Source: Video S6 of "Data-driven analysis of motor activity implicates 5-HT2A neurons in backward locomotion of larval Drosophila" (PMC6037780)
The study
The authors look for neurons that regulate crawling in Drosophila larvae, combining calcium imaging of the isolated nervous system with behavioural tests in which chosen neurons are activated or silenced.

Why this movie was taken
It is part of a silencing test on serotonergic (5-HT) neurons. Free-moving larvae on an agar plate held at 32 °C are stimulated with blue light (488 nm, 0.5 mW/mm²), an aversive stimulus. The first frame is labelled trh-Gal4 (control, driver without effector) and the last trh>Shibire, so the two genotypes appear to be shown one after the other. trh-GAL4 targets 5-HT neurons; Shibire-ts is a temperature-sensitive tool that blocks their output at the warm temperature. The view is through a stereomicroscope, with the larva dark on a grey background and no fluorescent marker. Recording was at 15 frames per second; the movie plays at 2x speed. No clock is printed, and the times of light on and off are not given for this movie. Scale bar 1 mm.

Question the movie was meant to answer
Does silencing 5-HT neurons change how a larva moves when exposed to blue light, and if so, how?

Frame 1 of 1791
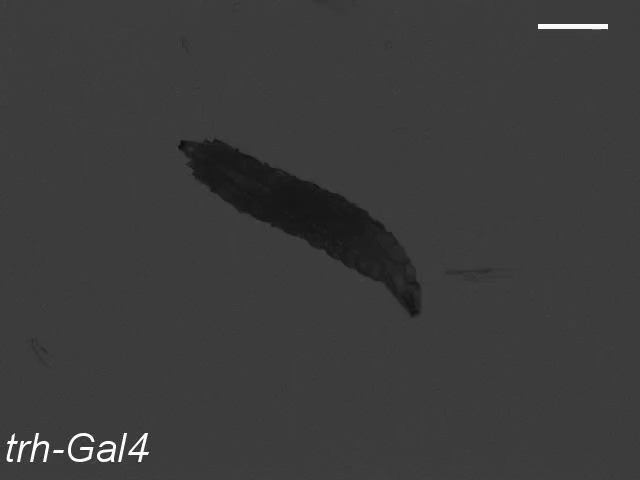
This control larva carries only the trh-Gal4 driver, so its serotonergic neurons should still release transmitter normally at 32 °C and its behaviour sets the baseline. A larva crawls by passing waves of body-wall muscle contraction from segment to segment, tail to head for forward travel and head to tail for backing up, while asymmetric contraction of the anterior segments bends the head to steer. Motor circuits in the ventral nerve cord generate these waves, and serotonergic neurons in the brain and nerve cord can modulate them. From other work, strong blue light is detected by Bolwig's organs in the head and by class IV sensory neurons tiling the body wall, and it drives avoidance. In the other genotype, temperature-sensitive Shibire, a dominant-negative dynamin, should stop synaptic vesicle recycling and so silence serotonergic output, testing whether the response needs it.

Here the larva is about 4 mm long. Its tapered, paler end with a dark tip is probably the head with its mouth hooks, and the blunt, fringed end with a small dark projection is probably the tail with its spiracles. The anterior segments bend to one side, consistent with steering or a head sweep, but one frame cannot show whether a wave is travelling or whether the light is on.

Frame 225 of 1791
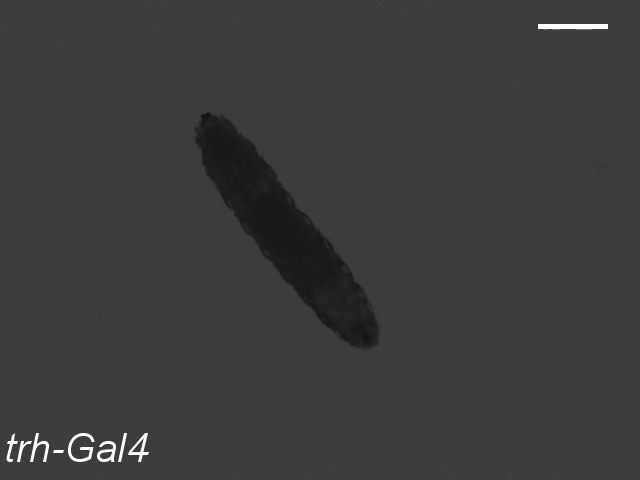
The control larva finishes its turn and settles into regular forward crawling. At first it hardly gains ground while the head bends further to one side; then marks on the agar slip back past the tail as it runs at about 0.6 mm/s, if 15 frames are one second. The plate is moved to keep it in view. Travel toward the tapered end supports the earlier head assignment. The trunk swings by about 30° into line behind the redirected head, probably because left and right body-wall muscles return to similar activity as peristaltic waves carry the posterior segments along.

During the straight run the head blunts and then narrows again about every 15–18 frames (1.0–1.2 s), usually for only a few frames. The blunt head at the end of the interval falls within this rhythm. It is therefore most likely a forward wave reaching the anterior segments, which shorten and widen, rather than a withdrawal. The marks have left the view by then, so the latest speed is uncertain. No light-on label is shown, so this is unstimulated behaviour.

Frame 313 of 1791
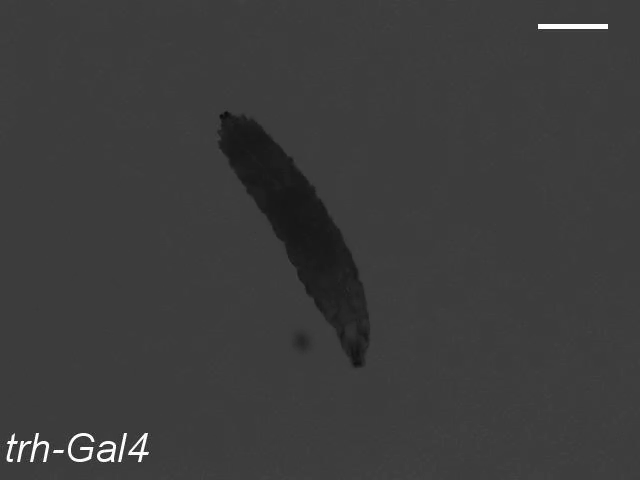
The control larva keeps crawling forward and steers into a shallow turn. Its head goes through about five blunt phases 15–21 frames apart (1.0–1.4 s at 15 frames per second), each followed by a narrow reach, so peristaltic waves keep arriving at a steady pace. A blurred spot, probably on the agar, passes from ahead of the larva to beside its head, and measured against it both head and tail advance by 1.4–2.0 mm in the second half of the interval, roughly 0.5 mm/s. The regular alternation makes the blunt head noted earlier a phase of forward peristalsis, not the start of a retreat.

The anterior segments swing first slightly to one side and then to the other, and the trunk now curves behind that new heading. Stronger body-wall muscle contraction on the inner side probably produces the bend while waves continue to drive the body. The larva thus combines turning with forward progress, without visible backing or a prolonged stop. No light-on label is shown, so the turn is most likely ordinary exploration.

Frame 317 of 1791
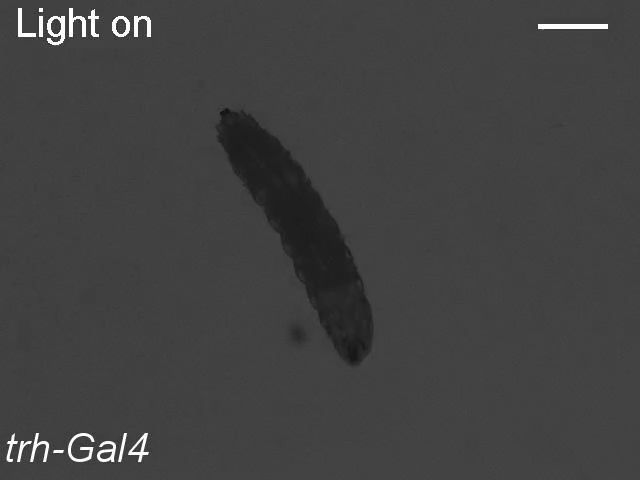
The blue light has just reached the control larva, whose photoreceptors and class IV neurons should be starting to respond, but no avoidance is visible yet. The light-on label appears and the field brightens, so the larva probably made its earlier crawling and shallow turn before the stimulus, as ordinary exploration rather than light avoidance.

The head changes from narrow and extended, with its dark tip protruding, to broad and blunt, with the tip drawn in. The anterior segments have probably shortened, displacing body fluid and widening the front end. Against the blurred spot, head and tail still edge forward by about 0.1 mm or less, with no clear turn or retreat.

The blunting is complete within a few frames, almost with the light, and similar blunting occurred during unstimulated crawling. It is therefore more likely the next phase of a forward stride than a reaction, although a very early withdrawal remains possible.

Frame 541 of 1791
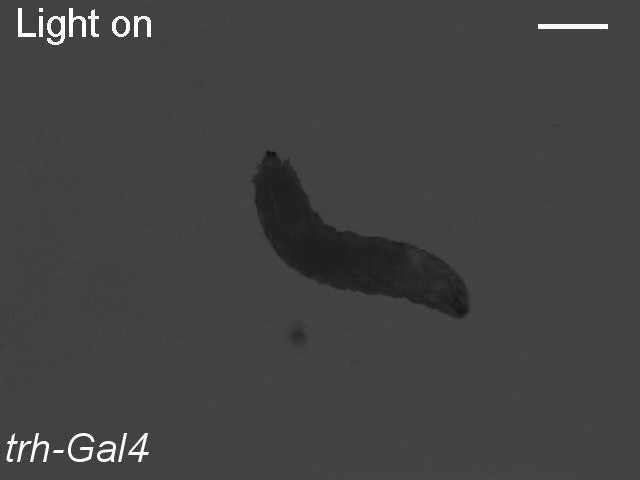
The lit control larva now does what it had not done before the light: it stops advancing, casts its head from side to side, and only then starts off on a new heading. About 1 s after light onset, assuming 15 frames per second, the head finishes one forward reach and bends to one side, where it stays for about 3 s. It then swings to the other side across the agar spot, bending by up to about 70°, and stays mostly on that side for another 4–5 s, reaching and drawing back. Finally it pulls in and sweeps steeply back to the first side, nearly at right angles to the trunk. The tail moves by only about 0.1 mm for roughly the first 9 s, so forward waves are probably suppressed while left and right anterior muscles contract alternately, driven by photosensory input.

After the largest sweep, crawling gradually resumes. The tail advances by about 0.7 mm, and the bend shifts backward as the trunk begins to follow the head, which now points roughly 30° off the original course.

With serotonergic output presumably intact, this long bout is probably light avoidance, although one animal cannot exclude a spontaneous turn. Other work describes the same combination of light-evoked pausing, head swinging and direction change (PMC2711092). No sustained backing is visible.

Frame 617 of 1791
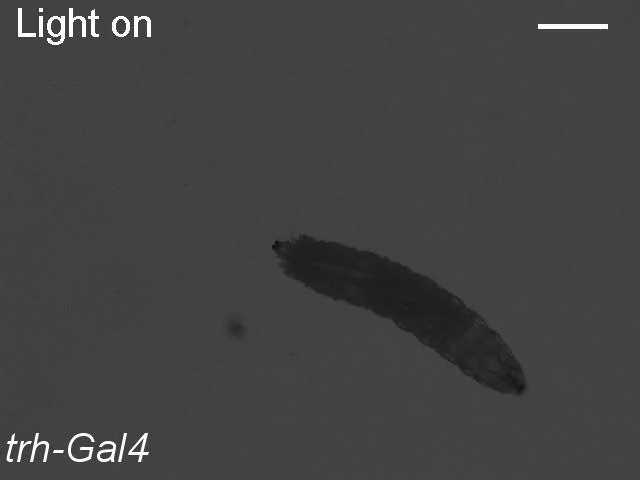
The control larva returns to forward crawling under continuing blue light, confirming the resumption suggested earlier, but at a slower rhythm than before the light. Against the agar spot, its head advances in three nearly equal steps of about 0.7 mm along an almost straight course, roughly 2 mm in all. The head narrows as it reaches forward, then blunts while its position holds. Blunt phases fall 21–27 frames apart (1.4–1.8 s at 15 frames per second), against about 15–18 frames in the unlit straight run, and speed is near 0.4 mm/s instead of 0.5–0.6. The head stays extended and still for up to about a second between steps, so the larva probably waits longer between waves. Light is known to reduce linear speed as part of larval avoidance (PMC2711092), which fits, though the preceding turn could also have slowed it.

The tail moves up by about 1.7 mm, mostly when the head does, and the sharp posterior bend relaxes to a gentle arch. Peristaltic waves have probably regained control of the whole trunk as left-right muscle activity evens out.

No large head cast or backing appears. The larva may have sensory adaptation, or its motor circuits may have switched from turning to running away; the movie cannot distinguish these.

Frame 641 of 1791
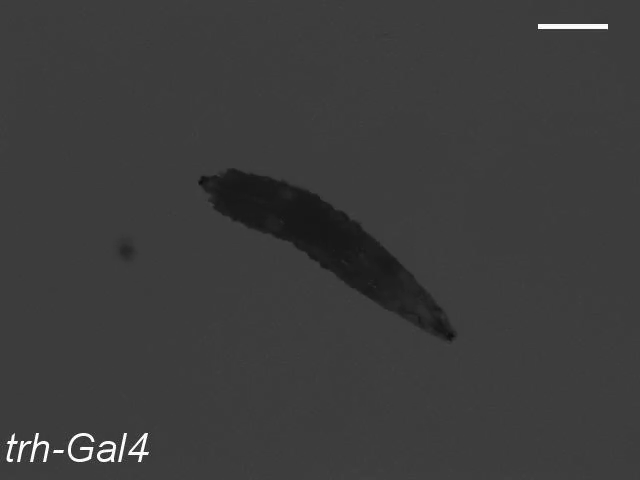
The control larva completes one more forward stride as the blue light goes off, then holds still without turning or backing. The light-on label disappears at the start of the interval and the field darkens. Against the agar spot, the head narrows and reaches forward by about 0.7 mm within roughly 8 frames, and the tail follows by about 0.5–0.6 mm, settling slightly later. This stride was probably already under way when the light ended. The larva's later shift across the view matches the spot's, so the plate was moved.

For about the last 12 frames (0.8 s at 15 frames per second) the head stays extended and narrow. At the earlier rhythm of about 25 frames per step it should be blunting again by now, so the next wave may be delayed. Falling photosensory drive could slow the wave-generating circuits, but ordinary stride variability explains so short a pause equally well. The nearly unchanged course shows no immediate steering response to light-off.

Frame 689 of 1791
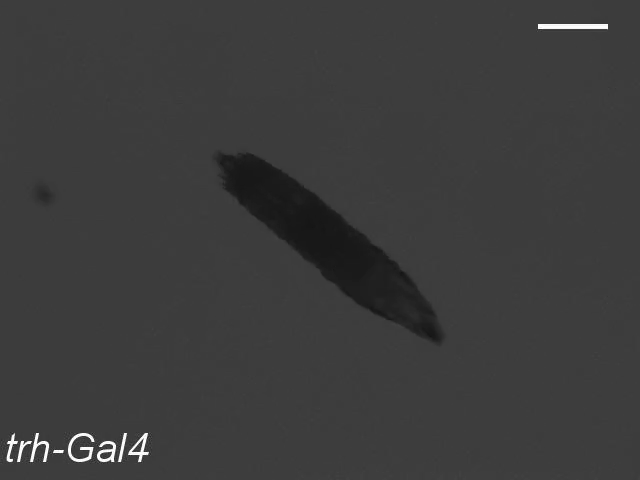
Control circuits pause the larva for about 1.6 s around light-off and then drive forward strides at a quickening pace in the dark. The head stays still against the agar spot for about 24 frames in all, counting the end of the previous interval, so its last two blunt phases are about 36 frames apart (2.4 s at 15 frames per second), longer than the 21–27 frames under light. It then reaches forward by about 0.65 mm and repeats the step, with later blunt phases about 24 and then 15 frames apart. The last gap matches the unlit rhythm before stimulation. Falling photosensory drive may have delayed one wave and then released the slower rhythm seen under light, although ordinary stride variability remains possible in one animal.

Against the agar spot the tail gains about 1.5 mm, moving largely during the head's steps. Other work on larval crawling also describes tail and head moving together early in a stride, with the gut carried forward before the body-wall wave arrives.

The remaining trunk arch straightens as posterior segments line up behind the head, probably through balanced left-right muscle contraction. No large head cast or backing follows light-off, though the trunk turns about 15° as it straightens behind the head.

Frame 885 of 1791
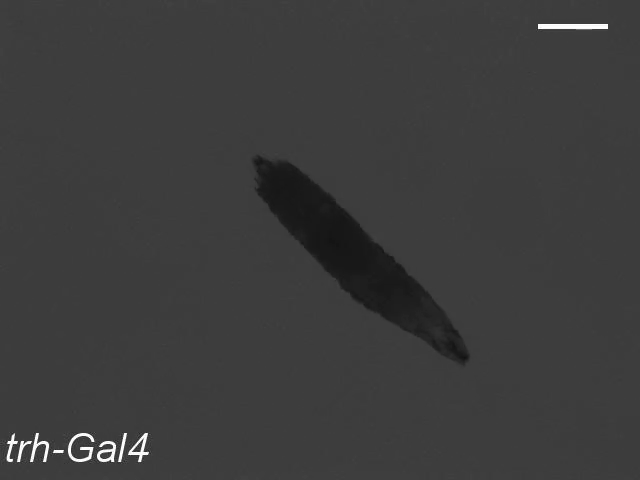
Control motor circuits keep producing regular forward crawling in the dark. The head blunts and narrows again every 15–18 frames (1.0–1.2 s at 15 frames per second) throughout, about a dozen strides in a row. This is the rhythm the larva had before the light and is quicker than its 21–27 frames under light, so the pause at light-off has given way to the unstimulated pace. The agar spot leaves the view early as the plate is moved to follow the animal. Without that landmark the distance covered is uncertain, but the unbroken stride sequence gives no sign of sustained backing.

The heading drifts by only about 10° and partly returns, with the trunk nearly straight, which suggests balanced left and right muscle activity. No large head cast occurs in about 13 s. The contrast with the lit period makes the earlier casting more likely a light response, though one animal proves little.

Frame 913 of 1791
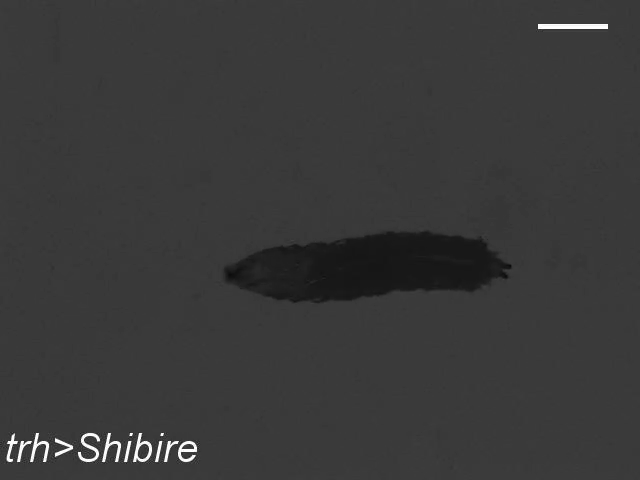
Control circuits keep cycling through what looks like another crawling stride with the light off. The narrow head broadens and blunts, then is narrow again about 14 frames later (0.9 s at 15 frames per second), close to the earlier rhythm. No agar landmark confirms forward travel.

The movie then switches to a different larva, trh>Shibire, about 4.1 mm long. At 32 °C, blocked dynamin should deplete releasable vesicles in its serotonergic neurons, though nothing here reports transmitter release directly. It holds a normal, nearly straight posture with the paler head tapered and the spiracles projecting, so body-wall tone is not grossly lost. Its anterior segments widen between the first and last views, perhaps as part of a stride.

The whole body shifts tailward about 3 mm in roughly 9 frames, much too fast for backward crawling, so the plate was almost certainly moved. No light-on label is shown; this begins the silenced larva's own baseline, too brief to reveal a genotype difference.

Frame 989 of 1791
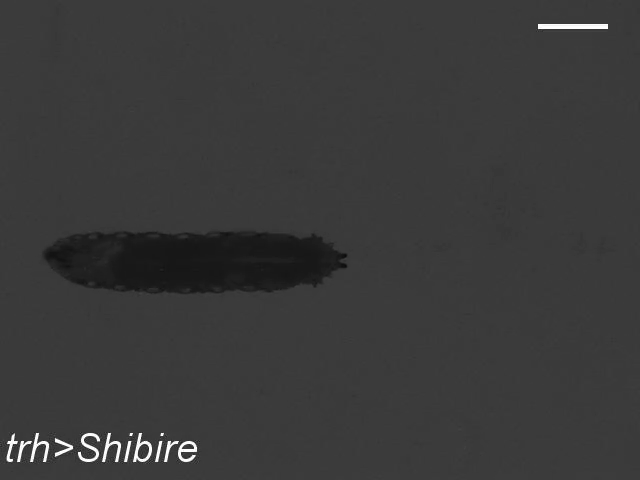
The trh>Shibire larva crawls forward vigorously with no light-on label, so silencing serotonergic output, if Shibire is working, does not abolish the motor rhythm. Its head advances about 2.6 mm and its tail about 2.4 mm, while faint marks on the agar behind it shift much less. The head gains ground in three bursts of roughly 0.6–0.8 mm, narrowing as it reaches forward and then broadening as progress nearly stalls. The tail advances in the same bursts, as in the control. This supports reading the earlier widening as part of a stride.

Strides recur about every 24 frames, or 1.6 s at 15 frames per second, slower than the 15–18 frames typical of the control's straight runs in the dark. Average speed is about 0.5 mm/s, within the control's unlit range of 0.5–0.6 mm/s, so longer strides roughly make up for the slower rhythm. Neither difference can be assigned to genotype from one animal each. Other work also found that silencing serotonergic neurons with tetanus toxin left distance crawled in the dark unchanged (PMC2711092).

The trunk stays nearly straight, without head casts or backing, so left-right muscle activity is probably balanced. This is the baseline for judging its light response.

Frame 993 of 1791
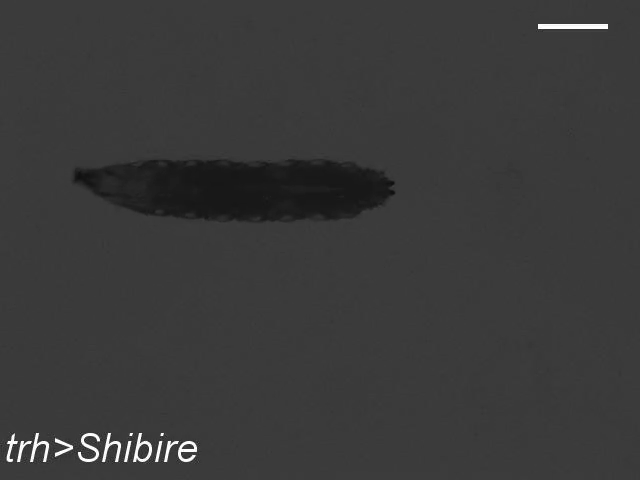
The trh>Shibire larva makes another quick forward reach, still with no light-on label, so this belongs to its unstimulated baseline. Over four frames (about 0.3 s at 15 frames per second) the blunt head becomes narrow and pointed, with its dark tip, probably the mouth hooks, thrust forward. The whole body shifts across the view along with faint agar marks, so the plate was moved. Measured against those marks, if they are correctly matched, the head still gains roughly 0.4 mm and the tail 0.2–0.3 mm.

The tail end becomes rounder and its fringe more compact as the head extends, probably because the terminal segments shorten and push fluid and gut forward while the anterior muscles relax. This matches the start of a forward stride seen in the control. The head tip deviates slightly to one side, too little to call a cast. Serotonergic silencing, if effective, therefore leaves this near-simultaneous head and tail movement intact.

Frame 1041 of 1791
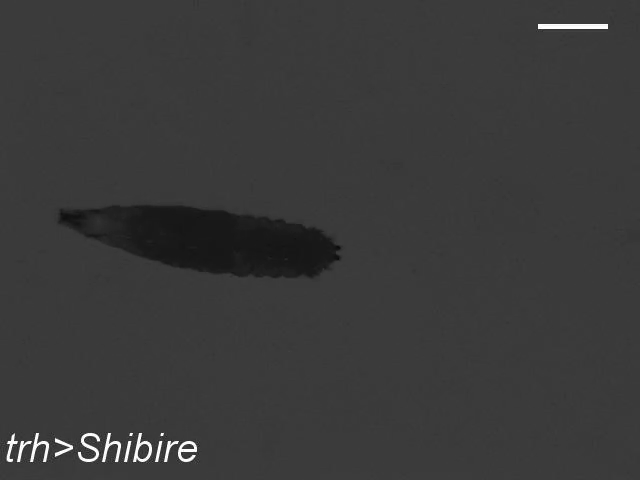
Motor circuits in the trh>Shibire larva drive about two more strides, with no light-on label, and these samples resolve the order within each stride. The tail rounds up and compacts at the start, middle and end of the interval, and the head blunts about 16 frames after each of the first two compactions. This sequence fits a contraction wave running tail to head in about 1 s at 15 frames per second, recurring every 24 frames or so (1.6 s), although the wave itself is not followed continuously.

Body length falls from about 4.6 to 4.1 mm within 8 frames of the first head extension, so rear segments still catch up after the head reaches forward; head and tail movement is less simultaneous than I suggested. The body axis tilts only about 5°, without a cast or backing. Plate movement makes the distance gained uncertain. If Shibire is effective, the ordered rhythm does not need ongoing serotonergic output in this animal.

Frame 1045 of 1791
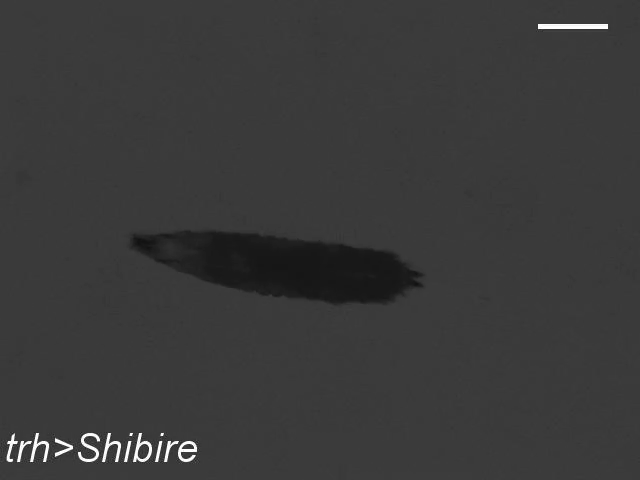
Motor circuits in the trh>Shibire larva carry the current forward stride from the rear segments toward mid-body, still with no light-on label. The tightly scalloped body wall that marked contracted segments in the posterior third smooths out, while the clearest remaining folds lie near mid-body. The rounded tail also relaxes, and its spiracles project again. Most of the roughly 0.2 mm gain in body length, to about 4.25 mm, probably comes from this posterior re-extension.

A shift of about a quarter body length in four frames (0.27 s at 15 frames per second) fits the earlier estimate of about 1 s for a whole wave, although motion blur may soften some folds. The head stays narrow and extended, as expected before the wave reaches it.

The whole body moves tailward by more than 1 mm, too fast for backing, so the plate was probably moved. If Shibire is effective, segmental contraction and relaxation continue in sequence without serotonergic output.

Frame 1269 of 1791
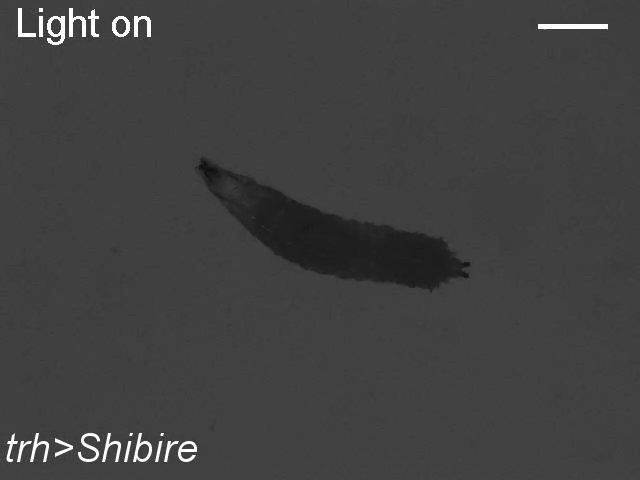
The trh>Shibire larva stops and casts its head to both sides soon after blue light comes on, so if Shibire is effective, pausing and casting do not require ongoing serotonergic output. Before the light it crawls nearly straight at about 0.6 mm/s, with strides mostly about 18–24 frames apart.

On light onset the body first stretches, with the head reaching forward to a length of about 4.8 mm while the tail stops. About 1.2 s later (assuming 15 frames per second) the head blunts and bends strongly to one side, by roughly 60–80° at its tip. It holds there for under a second, pulls in, and within about 0.5 s swings to the other side, where it reaches out about 30° off the trunk. Stronger contraction of the anterior muscles first on one side and then the other probably produces this.

Measured against an agar speck, the tail shifts by only about 0.1 mm for roughly 2.8 s, so forward waves are probably suppressed. It then advances by about 0.7 mm with the head still bent, and crawling resumes along the second bend.

This is the same pause and alternating casting that the control showed about 1 s after light, but compressed: under 3 s with the tail held, against about 9 s in the control, and with one sweep to each side. A shorter bout in one animal could be individual variation.

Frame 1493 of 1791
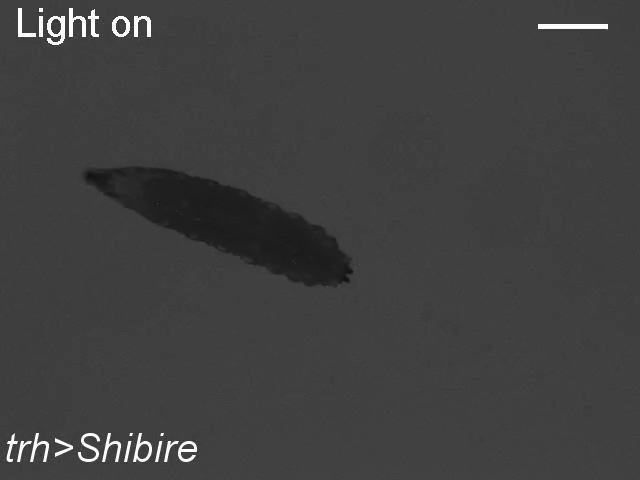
If Shibire is effective, crawling circuits in the trh>Shibire larva turn the second head bend into a new heading under blue light without ongoing serotonergic output. The trunk falls largely into line behind the head within about 40–45 frames (about 3 s at 15 frames per second), and the body axis stays near that heading for several seconds. It then veers gradually back by about 12–15°, probably through a mild shift in left-right muscle activity.

The head alternates between blunt and narrow, and the tail repeatedly compacts with its spiracles drawn in at stride starts, so forward waves continue throughout. Strides are first irregular, about 12–21 frames apart, and then settle at about 15 frames (1 s) for the rest of the interval. The wave rhythm is therefore quicker under continuing light than the roughly 18–24 frames of this larva's unlit baseline. The control, by contrast, resumed crawling under light with slow strides of 21–27 frames. Speed is roughly 0.5 mm/s and then 0.6 mm/s, though faint landmarks make this uncertain.

No further large cast occurs, so this larva's casting was confined to the first seconds of light and its running then quickened. Whether that reflects serotonergic silencing or one animal's variation cannot be told here.

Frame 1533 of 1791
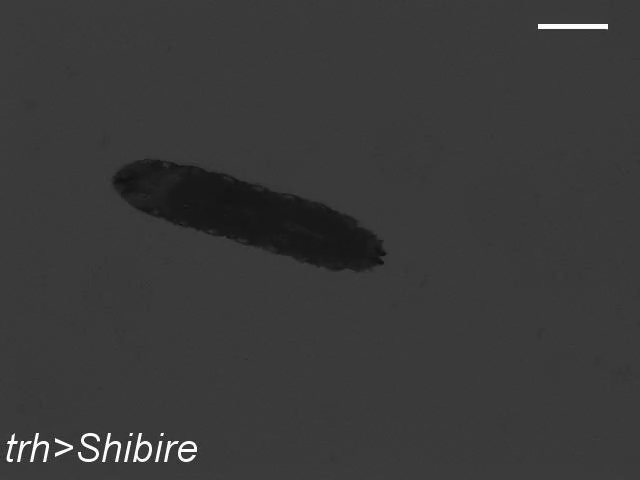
Forward crawling in the trh>Shibire larva runs almost straight through the end of the blue light, without a long pause, large head cast or sustained backing. The light-on label disappears and the field darkens partway through, yet the head keeps alternating, blunt once under light and twice after it. Folding of the posterior body wall precedes head blunting by only about 7 frames in the clearest cases (0.5 s at 15 frames per second), consistent with tail-to-head waves.

Blunt phases fall about 21 and then 12 frames apart (1.4 and 0.8 s), against a steady 15 frames in the preceding lit strides. The wave spanning light-off is thus slightly late and the next is early, so the timing shifts for a moment without the rhythm stopping. The control stood still for about 1.6 s at the same transition. The quick cycle itself was already present under light, so light-off did not start it. The body axis drifts only about 5°, so left-right muscle activity stays nearly balanced. If Shibire is effective, brisk peristalsis does not need ongoing serotonergic output here.

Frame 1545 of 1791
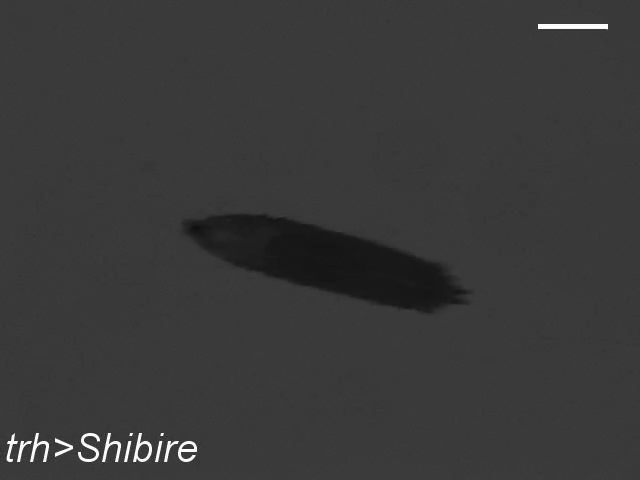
Motor circuits in the trh>Shibire larva drive another complete forward stride after light-off. The blunt head extends within four frames while the tail rounds up with its spiracles drawn in, so the terminal segments probably contract and push fluid and gut forward as the anterior muscles relax. The posterior wall is still scalloped two frames later, then smooths as the spiracles project again. Finally the pale anterior segments begin to widen, as expected when the contraction wave nears the head.

Measured against two faint agar marks, if correctly matched, the head gains about 0.6 mm and the tail 0.4–0.5 mm. This confirms forward travel despite the abrupt tailward shift of the view, which is too fast for backing.

The head is not yet fully blunt 12 frames after its last blunt phase (0.8 s at 15 frames per second), so this cycle is at least that long and could still match the recent quick strides. The trunk stays straight, without casting. If Shibire is effective, ordered peristalsis continues without serotonergic output.

